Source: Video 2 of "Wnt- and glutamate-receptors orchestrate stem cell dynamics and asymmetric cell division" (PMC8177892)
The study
The authors grow single mouse embryonic stem cells (ESCs) lacking Wnt-pathway components or glutamate receptor subunits, and examine their cytonemes (thin signalling filopodia), their handling of Wnt3a-coated microbeads and their divisions.

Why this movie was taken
It is part of a set showing living cells of each genotype. These ESCs are knocked out for Lrp5, a Wnt co-receptor; the file covers two independent clones (#1 and #2). Cells were seeded 4 h before staining with CellMask Deep Red, a plasma membrane dye, and imaged on a spinning disk confocal (40x/0.95 air objective) every 10 s for 10 min. Greyscale is inverted, so darker means more dye. Yellow boxes mark regions shown magnified and contrast-enhanced. The file appears to play whole-cell and magnified clips one after another, so the view may jump; the exact order is not stated. Clock in min:s; scale bar 10 µm. The methods for this imaging mention no beads; the dark spots are not identified.

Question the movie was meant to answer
What do the protrusions of Lrp5 knockout cells look like, and what, if anything, do they do over 10 min?

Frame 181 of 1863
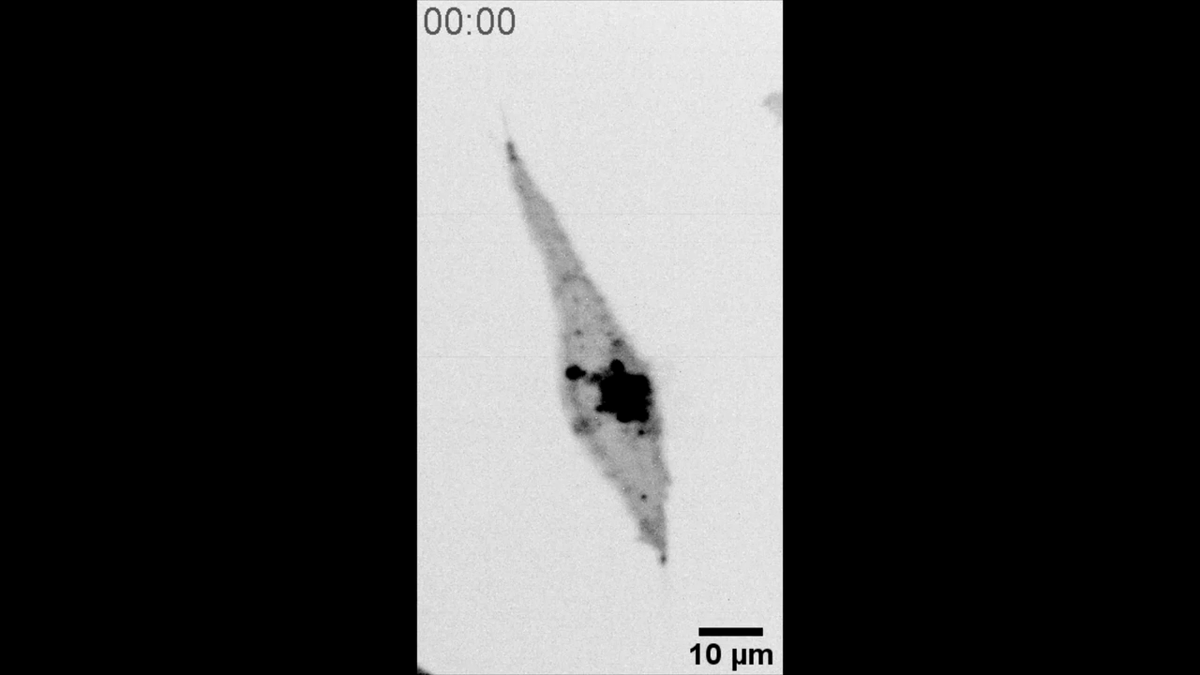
This is a single mouse embryonic stem cell lacking Lrp5, which normally works with Frizzled as a Wnt co-receptor. Lrp6, a related co-receptor, is presumably still present, so Wnt reception may be only partly impaired. ESCs extend actin-supported filopodia that probe their surroundings; those specialised for signalling, cytonemes, can contact localised Wnt sources and draw them to the cell body. Here the question is what protrusions form without Lrp5, and whether they extend, retract or sweep over 10 min.

At time zero the cell is attached and strongly bipolar, about 70 µm long, with two opposed arms and no neighbour in contact, though another cell just enters the field edge. In earlier work single ESCs mostly make two such opposed, elongated cytonemes, with actin in all cytonemes and tubulin only in the large ones (PMC7132109), so the arms themselves may be large cytonemes. A fine CellMask-labelled process extends roughly 6 µm beyond one tip, with only a faint trace beyond the other, while the flanks are nearly smooth. So loss of Lrp5 has not abolished large or thin protrusions in this cell, although one still image cannot show whether they are active or are adhesive, retraction-type fibres.

Smaller puncta in the cell body are probably endocytosed dye-labelled membrane. The large, saturated cluster near mid-cell could be accumulated endosomes or material stuck to the surface; its identity is unknown. A faint arc beside it may be the nuclear edge.

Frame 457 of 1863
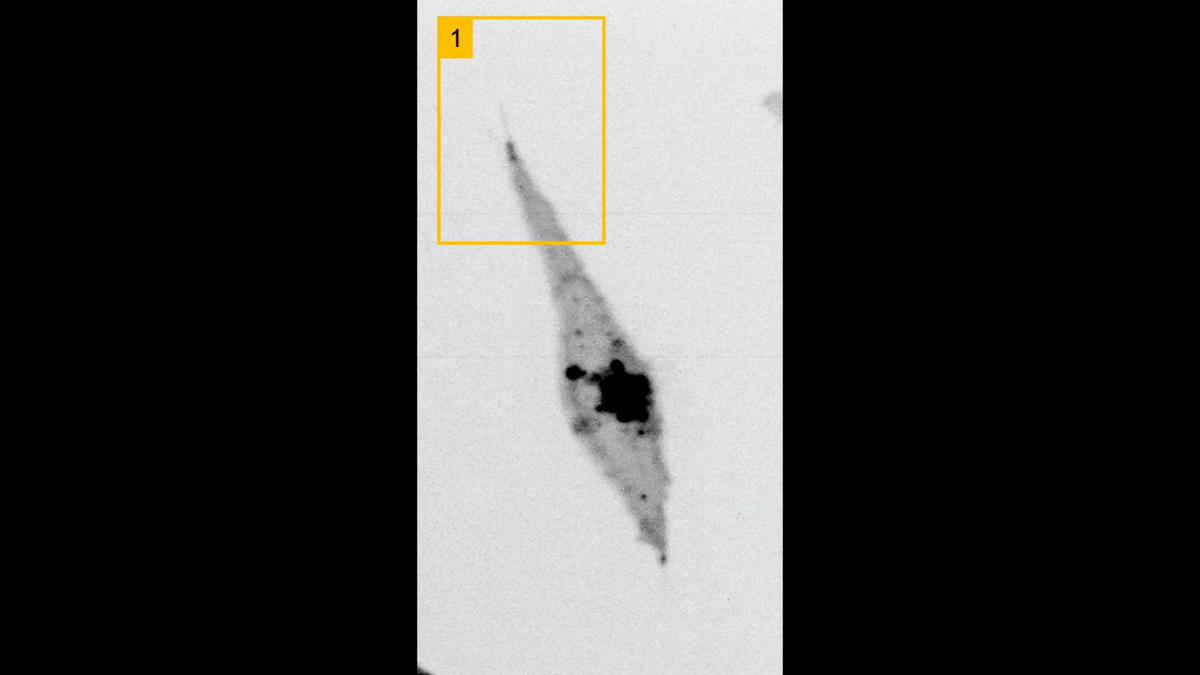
Without Lrp5, this cell builds and withdraws protrusions over minutes. The flank beside the saturated cluster throws out a spike about 5 µm long by 0:40–0:50, pulls it back to 1–2 µm by 1:20 and keeps only that stub for over two minutes. A narrow protrusion about 6–7 µm long stands there at 5:00, and by 7:40 the flank bears two, roughly 15 and 10 µm long. Their membrane-filled middles and fine tips suggest branched-actin sheets combined with filopodial bundles. The opposite flank also puts out spikes of about 5–7 µm near 7:00.

The lower arm sends out a thread about 10 µm long by 0:40, which swings to one side by 2:00 and has faded by 2:20, as a sweeping filopodium would. The upper arm carries side spikes, thins, flares at its tip and ends with one long bending process, so both ends of the long axis are active too.

Dark puncta change position along the arm and the cluster's lobes rearrange, which fits mobile endosomes, although focus changes could contribute. A dye-rich round body about 3 µm across hovers beside the upper arm from about 3:10 to 5:00 and seems to touch it; it is unidentified, so any signalling role is untested.

The current frame is time zero again, with the upper tip marked for magnification, so the flank protrusions have not retracted.

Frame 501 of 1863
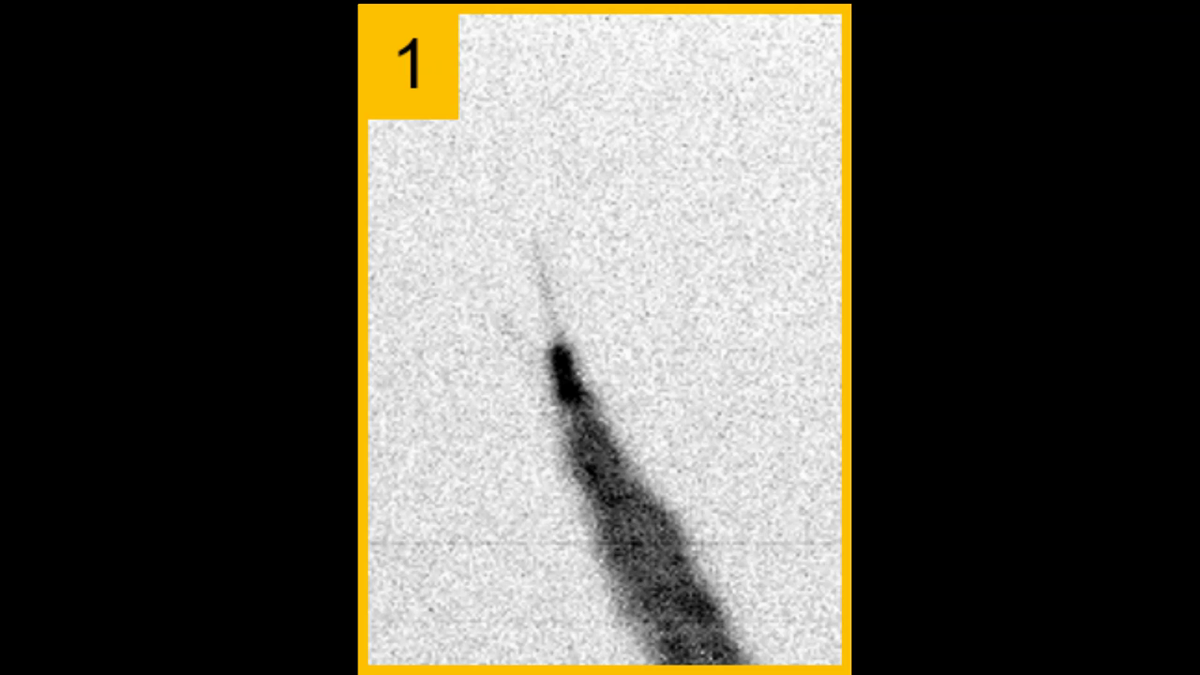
This is the same upper tip magnified, and it matches the time-zero view so closely that probably little or no cell time has passed; no growth or retraction can be read from the change of view.

The Lrp5-deficient cell narrows here to a dense, membrane-rich tip about 3 µm long, from which one thin, nearly straight process extends about 5 µm. A much fainter trace beside it may be a second process splaying from the same tip, though it barely rises above the noise. The thin process would fit an actin-bundled filopodium, but a retraction fibre left as the arm pulled back would look similar. Movement should help separate them: a filopodium can lengthen or sweep, whereas a retraction fibre usually stays anchored.

The tip's strong CellMask signal probably reflects folded or stacked membrane, or vesicles gathered there, rather than Wnt receptors, which this dye does not report. The process touches nothing visible, so its signalling role remains untested.

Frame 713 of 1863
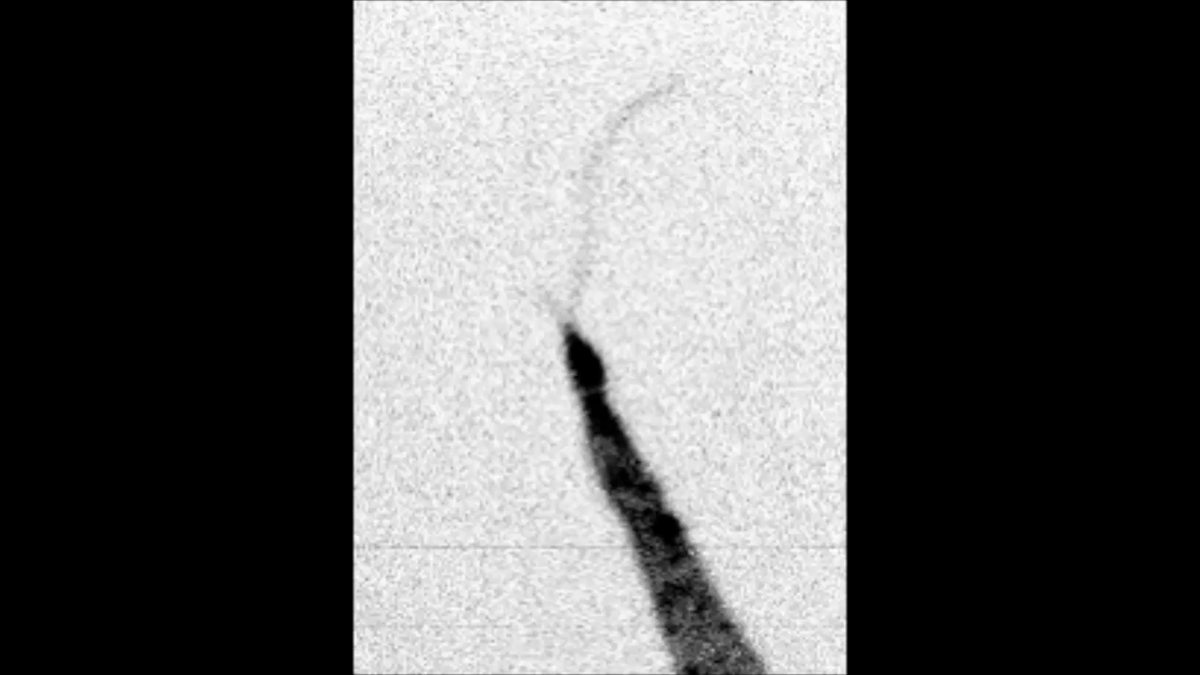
The Lrp5-deficient cell is actively rebuilding the end of this arm. The tip broadens in the first two minutes, and side spikes then appear on both flanks, reaching about 6 µm on one side by 4:40 before they withdraw. Two threads stand side by side at the tip by about 6:00; the tip then fans into a small sheet with a process at one corner. It narrows again, and by about 8:00 one process of 12 µm or more remains, ending curved and about 13–14 µm long, against about 5 µm at the start.

The fan suggests branched actin, and the long process probably polymerised from one of its corners; it may be a successor to the original rather than the same one. Its repeated bending and swinging favour a filopodium over a taut, anchored retraction fibre, although some apparent growth could be the process entering focus.

A dye-rich round body about 3 µm across approaches from outside, abuts the arm at about 3:30, moves off and returns several times until about 4:40, then blurs away. At 3:47 a faint thread seems to run from the arm toward it. That could be a brief tether or contact by a filopodium, but it is seen at one time point and the body could simply be drifting debris or a shed cell fragment.

Meanwhile the arm slims and dark puncta appear along it, consistent with contraction and endosome traffic. Lrp5 is therefore not needed here for dynamic, long protrusions; no Wnt source is identified, so signalling stays untested.

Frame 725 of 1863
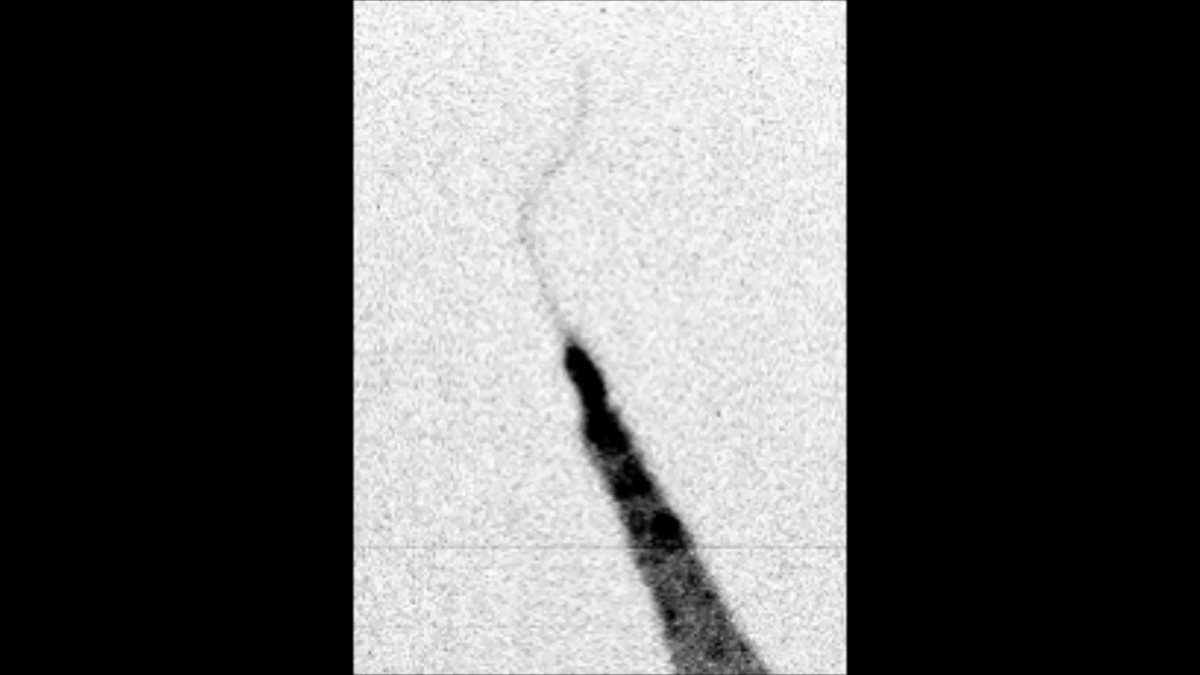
The Lrp5-deficient cell is now swinging its long process rather than lengthening it much. Within one or two imaging intervals the process whips to the opposite side, its tip crossing roughly 9 µm and its single curve becoming a hook; the outer half then straightens and the tip comes back about 5 µm, so that it ends S-shaped. Its visible length stays near 13–15 µm, so growth has probably slowed or paused. This free bending strengthens the case against a taut retraction fibre.

After the swing, the bend moves about 2 µm toward the cell, more than the arm tip pulls back (under 1 µm). Actin flowing rearward in the process could carry the bend, but a passive change of shape, or motion in and out of focus, could look similar.

Within the arm, the largest dark punctum holds its place while those nearer the tip shift and clump, consistent with some endosomes moving and one being tethered. The process is touching nothing visible in these views, so the sweep may be exploratory, but no capture or signalling is shown.

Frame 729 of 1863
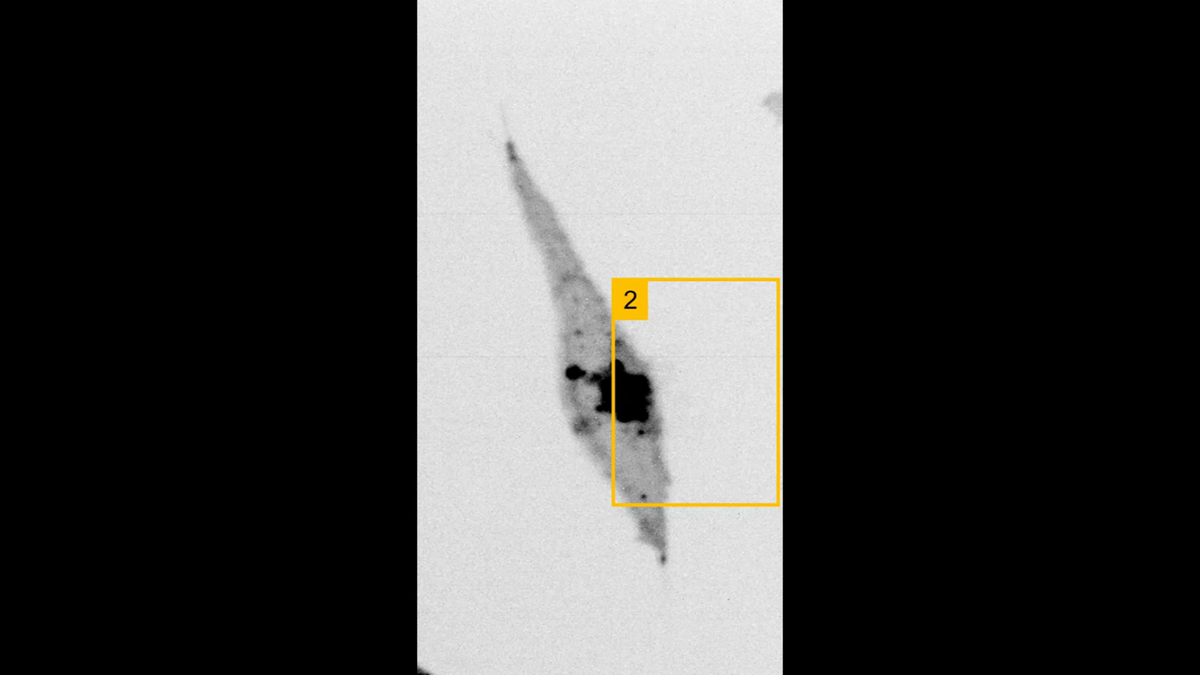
The Lrp5-deficient cell has not pulled its long process back in: the view has returned to the whole cell at its starting state, so the short process at the upper tip is the original one and no cell time can be read from the jump.

Attention now moves to the flank that later builds the two long protrusions. At the start this membrane is almost smooth, with only a slight corner about 1 µm high toward the lower arm, so there is no obvious pre-existing filopodium for those protrusions to grow from. They probably arise by new actin assembly at the cortex, although fine precursors could be too faint or out of focus.

The saturated cluster lies just inside this edge. If it is endosomal, it could supply membrane locally, but being close does not show that. The space facing the flank holds no visible cell or target, so outgrowth here would not need contact with one, though soluble cues cannot be excluded.

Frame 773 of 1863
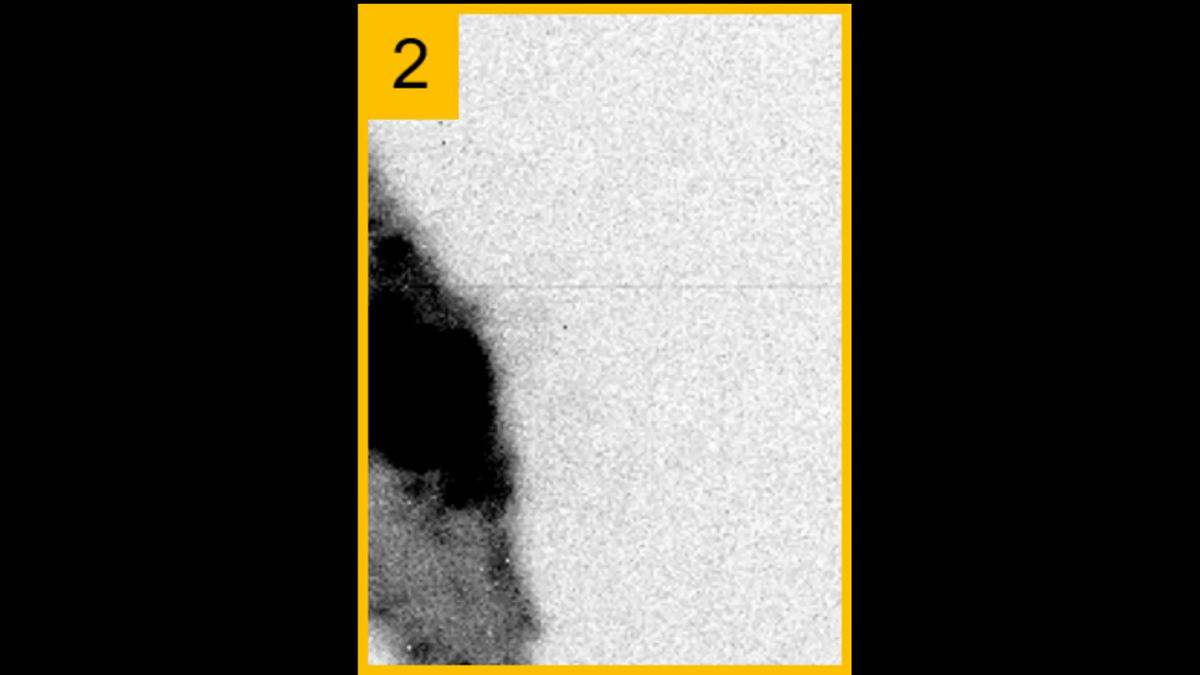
The flank of this Lrp5-deficient cell is still quiet, with no sign yet of the two protrusions it later builds. Its outline matches the time-zero view, so probably little or no cell time has passed. Even with the contrast raised enough to bring up weak CellMask signal, the membrane runs smoothly past the cluster to the same low corner near the lower arm. No thread crosses the space beyond. This strengthens the earlier guess that the protrusions start anew from the cortex, although something very thin or out of focus could still be missed.

A faint haze lies just outside the edge beside the cluster. It could be a thin membrane sheet lying flat there, but glow from the very bright cluster is at least as likely. The cluster seems to reach the cell edge mainly because it saturates at this contrast, so membrane delivery from it cannot be inferred.

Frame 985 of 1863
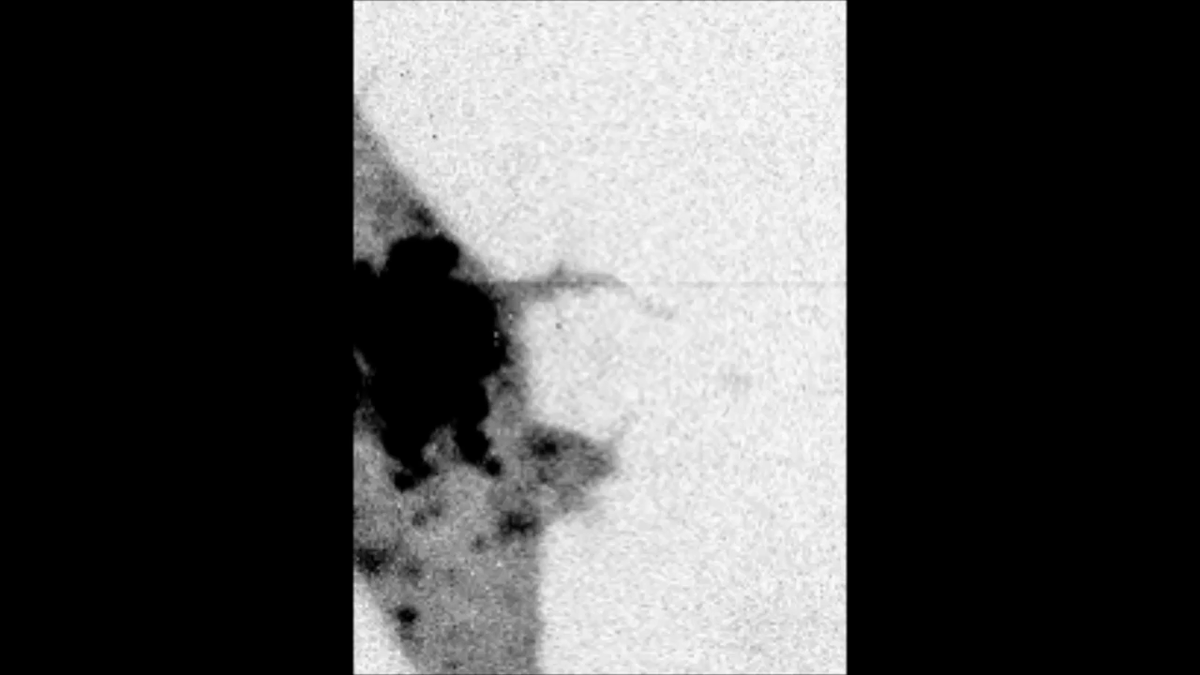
The Lrp5-deficient cell grows protrusions from its quiet flank, takes one back, then rebuilds and remodels. Within about 15 s a spike appears beside the cluster, not at the low corner near the lower arm; it reaches about 5 µm by 0:50, shrinks to 1–2 µm by 1:20, and lengthens again from the same place near 4:00. So the cortex there keeps a preferred site for actin assembly. By 5:20 two more processes stand lower on the flank. The upper process becomes spindle-shaped with a long, curved tip, about 15 µm in all.

One lower thread reaches about 11 µm and swings through roughly a right angle toward the lower arm in about a minute, then the lower pair is reduced to one. By the last view the upper process has thinned, bent and lost about half its visible length, and a broad lobe stands where the lower one was. Filopodium-like bundles and branched-actin sheets therefore probably interconvert here, although tilting out of focus could explain some of the shortening.

Dark puncta lie near the lower bases and later inside the lobe, and the cluster's edge breaks into small lobes. Both favour mobile endosomes, without proving that they supply membrane.

A blurred round body drifts to the flank beside the upper process between about 7:20 and 7:50 and is then lost from view. It may brush the cell, but no process is seen to hold or move it, so signalling remains untested.

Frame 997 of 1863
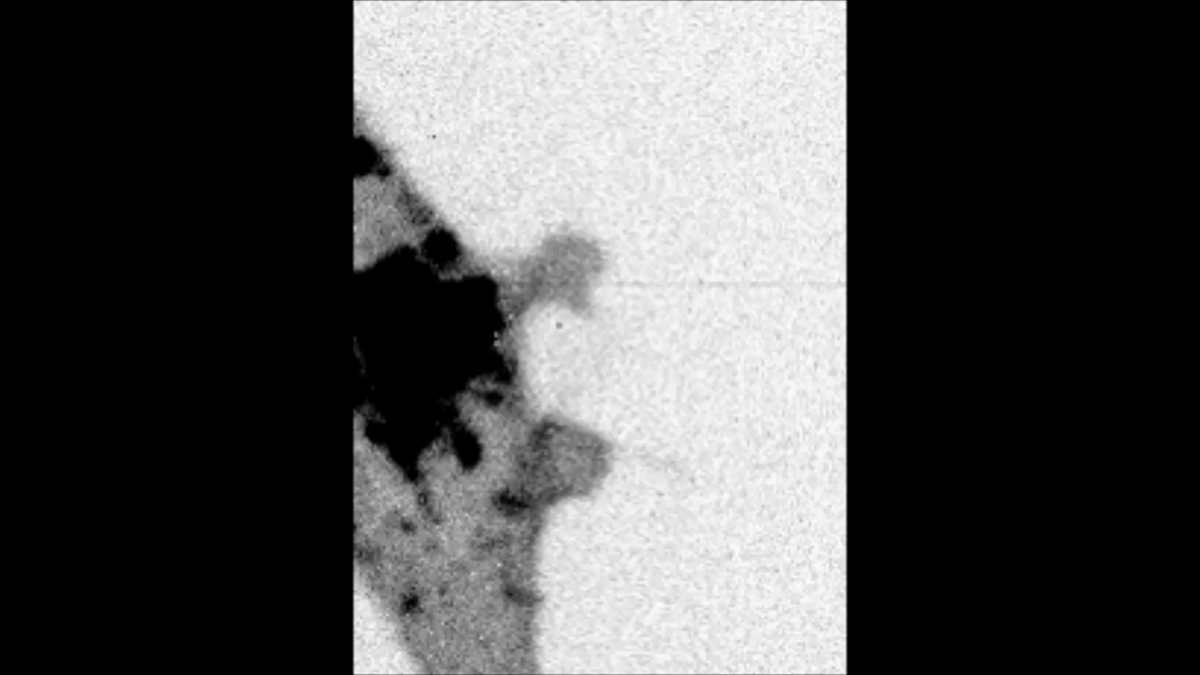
The Lrp5-deficient cell swaps a thin process for a sheet, over perhaps half a minute if the 10 s sampling holds. The upper process first loses its fine tip, then a side bump enlarges into a broad lobe on a short stalk. Retraction with branched-actin spreading would fit, strengthening the case for interconversion, although an edge-on sheet tilting flat could look similar. The straight line crossing it is a fixed camera feature, not a fibre.

The lower lobe persists but changes from pointed to blunt. A faint thread at its end first leans toward the upper process, then a similar thread points outward, which suggests a sweeping filopodium or replacement by a second one. No contact is clear.

Pieces of the cluster separate and move along the flank toward the upper arm, while its lower lobes rearrange. This is more consistent with endosomal traffic than with one rigid particle, but mobile surface material remains possible. The cell is still remodelling actively.

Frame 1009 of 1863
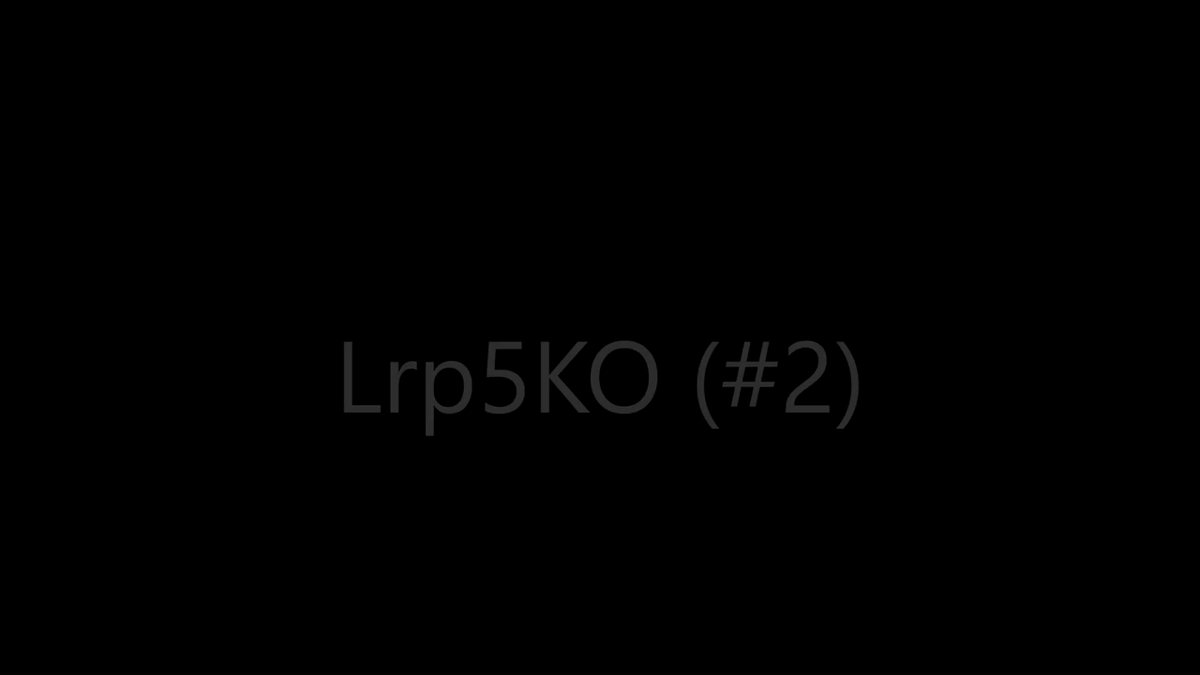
No cell is in view: a title introduces the second Lrp5 knockout clone, so the first cell, presumably clone #1, is last seen with both flank lobes still extended and the lower one carrying a faint thread. Its record ends with remodelling under way, so whether those lobes would later retract, spread or contact something is unknown.

A second clone matters because each knockout line grows from one founder cell and can carry its own off-target edits or chance differences. If clone #2 also builds and remodels thin processes, protrusive activity without Lrp5 is less likely to be a quirk of one line. The same goes for the saturated cluster: its absence would suggest something peculiar to the first cell. One cell per clone could still differ simply through cell-to-cell variation, and without a wild-type comparison here, normal rates or lengths cannot be judged.

